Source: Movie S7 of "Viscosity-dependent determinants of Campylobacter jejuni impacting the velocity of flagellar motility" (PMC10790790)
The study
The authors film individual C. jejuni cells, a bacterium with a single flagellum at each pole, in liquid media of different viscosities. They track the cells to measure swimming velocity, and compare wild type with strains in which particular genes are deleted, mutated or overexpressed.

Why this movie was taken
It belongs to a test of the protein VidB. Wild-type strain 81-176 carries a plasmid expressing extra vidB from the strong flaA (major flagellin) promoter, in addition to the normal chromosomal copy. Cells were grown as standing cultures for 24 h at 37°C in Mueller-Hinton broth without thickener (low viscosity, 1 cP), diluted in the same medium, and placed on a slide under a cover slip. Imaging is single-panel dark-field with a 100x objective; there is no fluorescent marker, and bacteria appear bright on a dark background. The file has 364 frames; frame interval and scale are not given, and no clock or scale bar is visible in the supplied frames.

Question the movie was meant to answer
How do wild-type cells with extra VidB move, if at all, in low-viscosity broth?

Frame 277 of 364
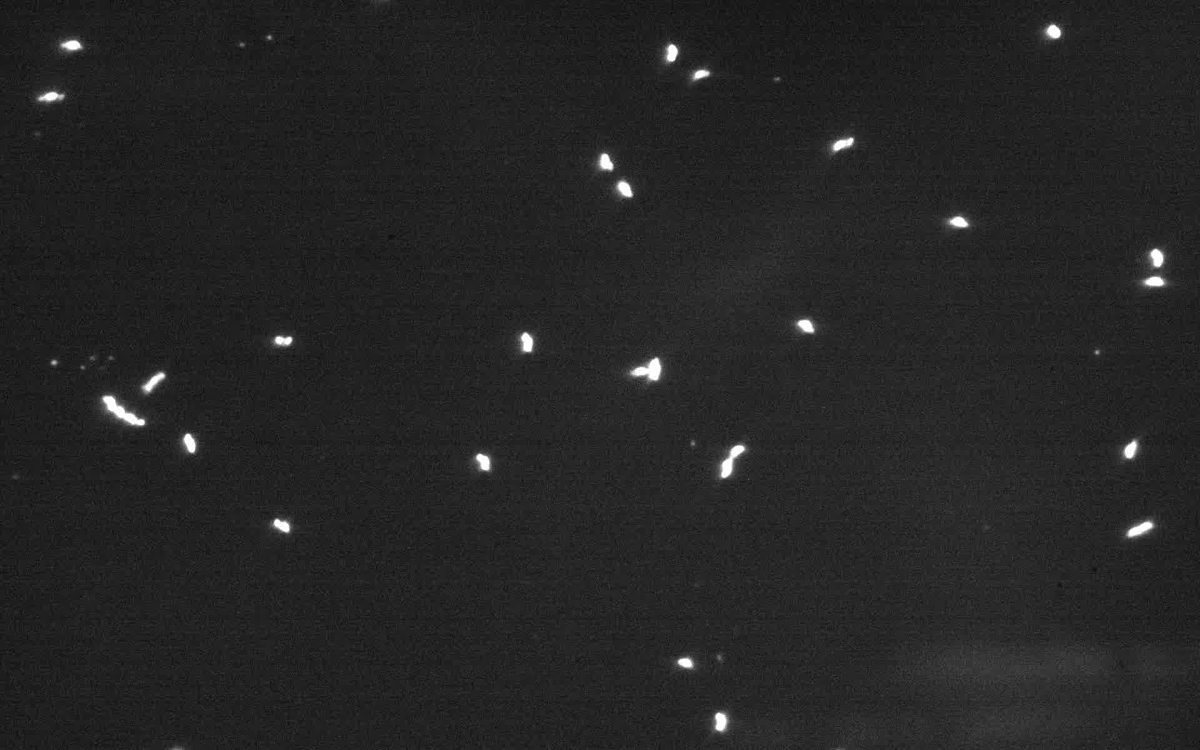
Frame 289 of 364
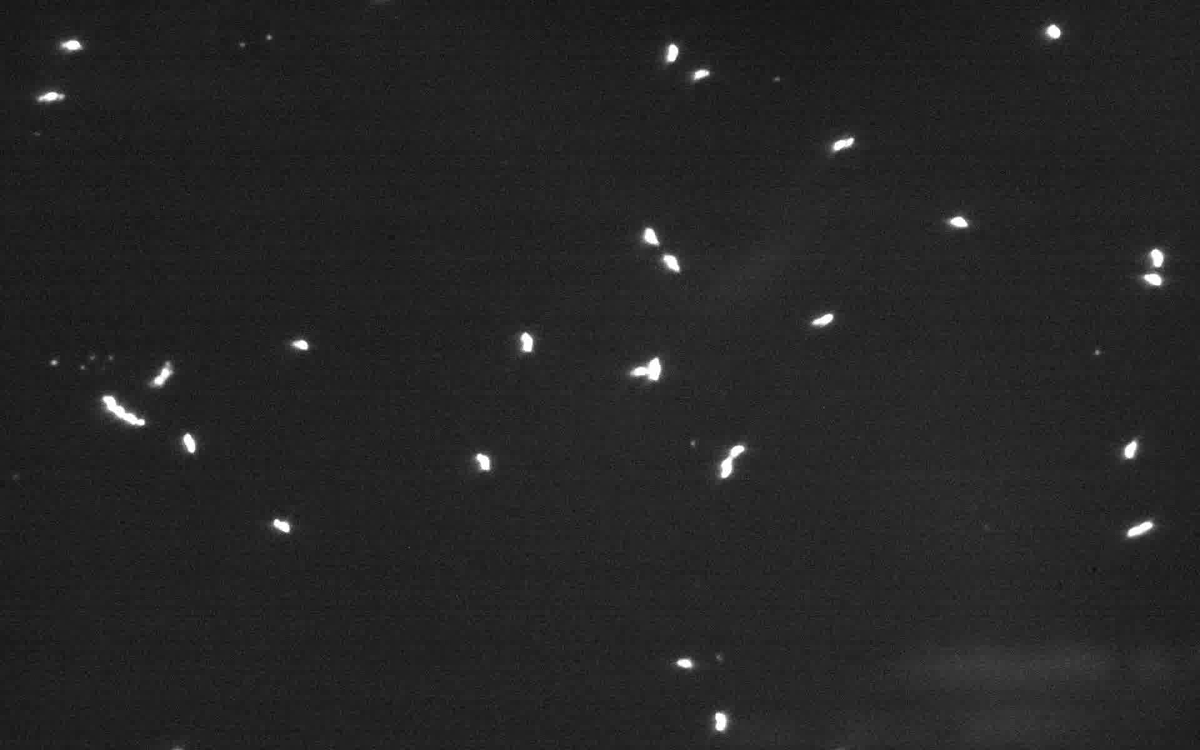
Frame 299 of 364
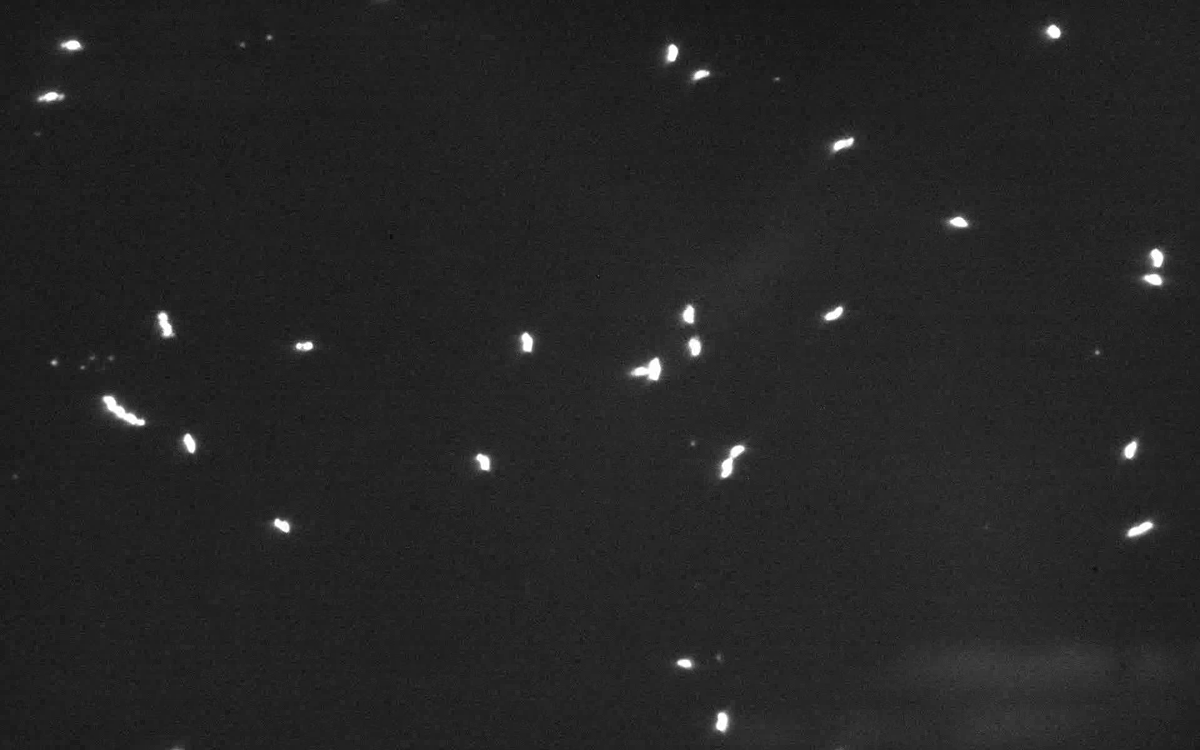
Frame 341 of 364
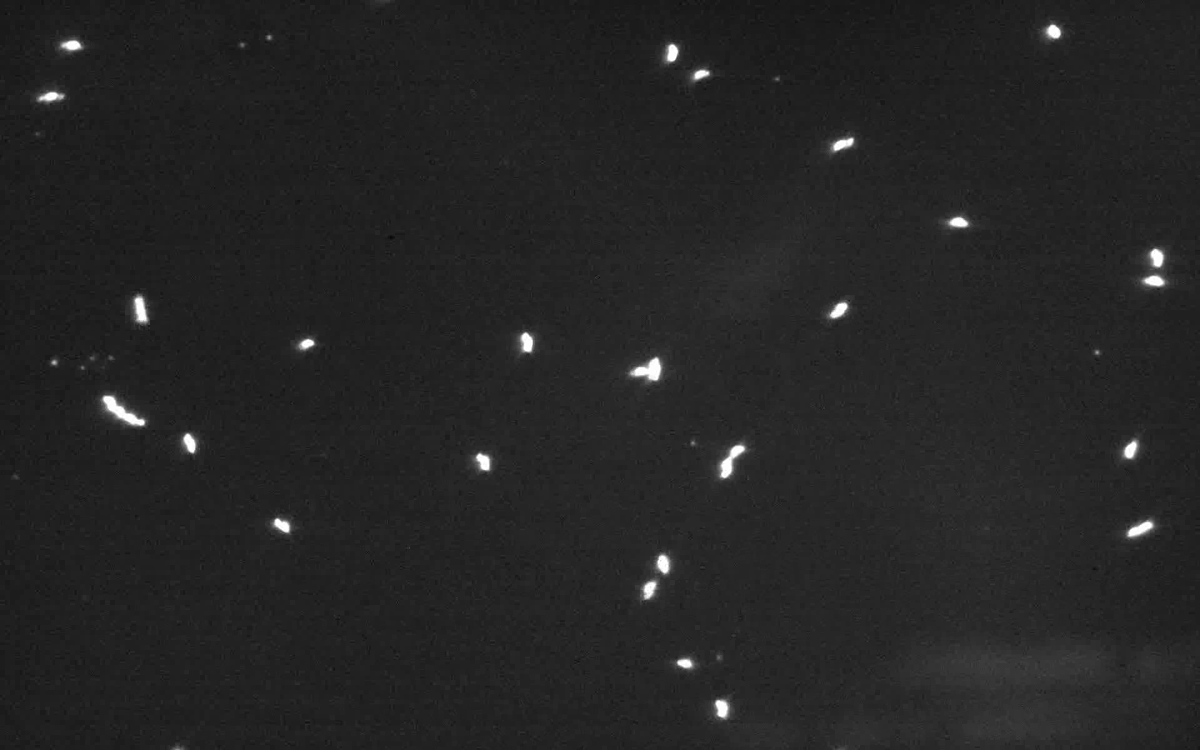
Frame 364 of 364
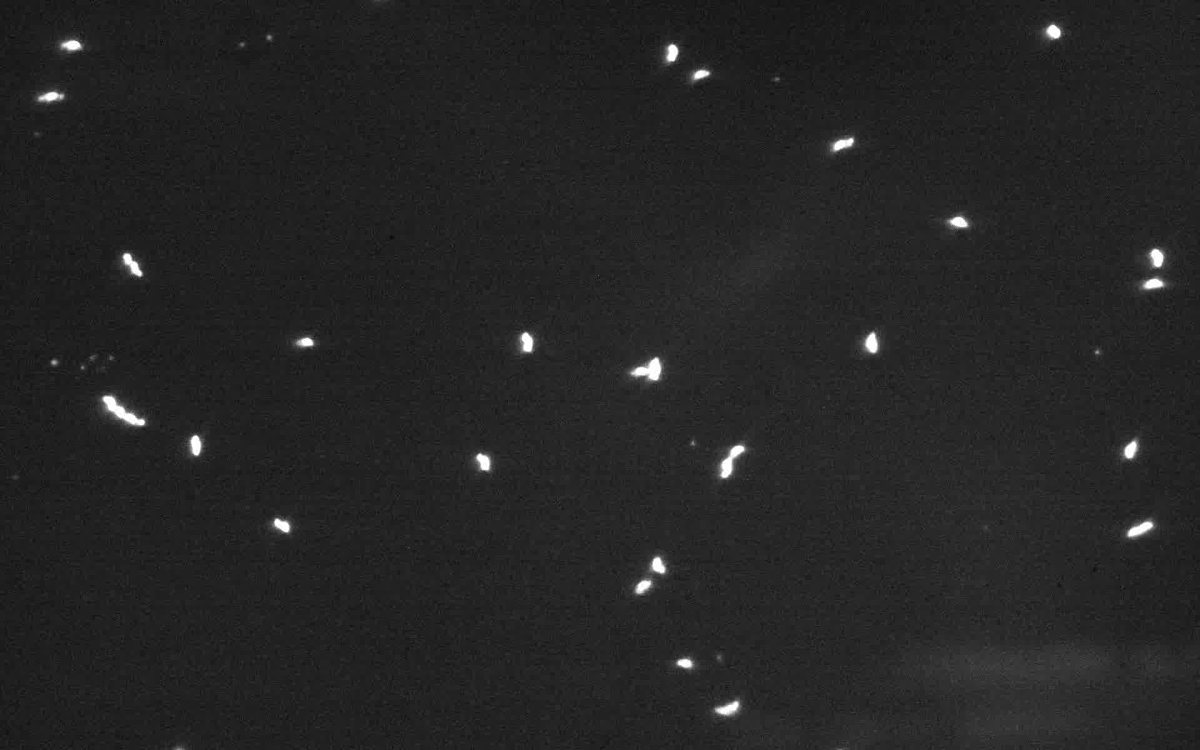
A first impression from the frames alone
A persistent swimmer is caught becoming a still cell in stages: slowing, rocking in place, then barely moving. Seen: after more than sixty body lengths of swimming, the cell slows progressively by frame 277 and creeps to about frame 291. It then stays in one place while its outline switches between compact and elongated (281, 291, 299, 312), and from about frame 332 changes little. Inference: this is a direct view of how the large still fraction could arise. Gradual slowing before arrest could mean a fading or braked motor; continued rocking could mean a turning motor on a body held by the glass. The order matters because the notes cannot tell braked from stuck cells.

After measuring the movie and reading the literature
A swimming Campylobacter slows and stays put
One long-swimming Campylobacter cell (1 of 1 followed in this way) slows over about 40 frames and then stays on one spot while its outline keeps changing more and more slowly, possibly because it was caught on the glass, though the cause was not tested.

What cannot be settled comes first. The movie gives no height, no flagella, no time or length scale and no freely drifting cell for comparison. Why this cell stopped is therefore untested, and it is one cell.

The event itself is real. The cell swims more than 70 body lengths, mostly at 4-6 pixels per frame. It slows unevenly from about 5 to 0.2 pixels per frame over frames 260-300, and then stays within a few pixels. A jump at every tenth frame sharpens some outline changes but does not create the arrest.

While in place the outline keeps changing: 100 degrees of angle, against 2-12 degrees in 10 of 11 unmoving cells and 28 in the other. Similar shapes recur, with two-lobed views 4, 8, 3, 11 and 29 frames apart. C. jejuni has a helical body that turns against its flagella, so a slowing body roll would look like this. One direction of turning is not established: one test supports it (p = 0.004), the other does not (p = 0.31). Passive rocking remains possible. After frame 332 the cell still creeps, so "barely moving" is right and "still" is not.

I lean, at about 50%, towards capture at the glass. Net progress ends before the outline stops changing, and displacement levels off near three pixels in frames 295-330. Three results weaken this. Displacement keeps growing slowly after 332. A doublet that paused and swam away was equally confined during its pause, so confinement does not prove lasting capture. And slowing began before the cell was pinned, as a fading or braked motor would give.

A specific VidB effect has little support: one object in the WT movie, perhaps several joined cells, settles similarly. The vidA movie had no arrivals, but few of its cells swam. No rates can be compared. Of 19 other cells measured in this movie, 15 jitter by 0.3 pixels or less, as glass-held cells would; contact was not shown. If so, "below 1 um/s" may mix stuck and braked cells. That is a question for the assay, not a refutation of the genetics.

The passages read in the paper, its supplement and Fig 7 give one velocity per cell and no within-track arrest. In Pseudomonas, tethered cells that spin, stop and lie flat are already known, with genes. What is left is a single C. jejuni example of a known kind. Fast recording of body roll and height on non-stick glass, with and without VidB, would decide.

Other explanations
Motor braked or clutched by excess VidB, then the cell settles: about 20%. For: gradual slowing, longer intervals, strain genotype. Against: 1 similar WT event; another cell and the doublet in the same movie still swim at about 5 and 7-8 px/frame after the target slows. Needs motor-speed measurement and strain comparison; not possible here.

Ordinary pause, with the movie ending before restart: about 17%. For: the doublet stops for about 30 frames and restarts, and its pause is confined too. Against: its first stop is more abrupt (about 4 to 0.1 px/frame within a few frames), and the target stays more than 70 frames. Its second stop slows more gradually (11, 8, 6, 5, 3, 0.1), which weakens that contrast.

Loss of energy, oxygen or light damage: about 8%. For: by the end the target and the doublet have both stopped. Against: the long cell (track 27) is still moving and the doublet recovered once.

Thermal rocking of a loosely held, motor-off body after 291: compatible with any of these and not excluded, because order-shuffle p = 0.31.

Focus, compression or tracking artefact as the whole cause: under 5%; the arrest is plain in raw frames.

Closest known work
Nearest, opened at passages: PMC6855561, Pseudomonas aeruginosa. Cells tethered to antibody-coated glass spin; most stop in 5-15 min and attach along the long axis, needing FlhF, FimV and MotAB. Same: a surface-held cell stops turning. Differs: forced tethering, many cells, genetics, minutes. Left as new: only one C. jejuni cell seen going from free swimming to staying put within about 100 frames, with contact itself not shown.

PMC7332011 (opened at passages), C. jejuni: helical body counter-rotates against its filaments; run-pause-run in pgp1 cells; Ficoll slows body rotation. Same: rolling and pausing. Differs: no lasting arrest in the passages read.

PMC10140304 (abstract only): YcgR brake slows motors.

PMC12423643 (abstract only): surface dwell times of swimmers.

PMC10790790 (source, opened): VidB as possible brake; no such arrest in the passages read.

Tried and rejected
A tracker flagged a WT arrest (S1 track 26), but frames show a passing cell handed to one already stuck. Other candidates in S1, S5 and S8 were slow drifters, cells shifting in place or crossings. PC1/PC2 phase was not a clean loop; PC1/PC3 was chosen afterwards and failed the shuffle test. Aspect spectra gave no stable roll period in fast swimming. Sharpness did not show approach to glass. Displacement levelling did not separate the lasting stop from the doublet's reversible pause. Withdrawn from my first version: that jitter of vidA still cells was measured per cell (it was not; only held objects per window were counted). No speeds in um/s are claimed.

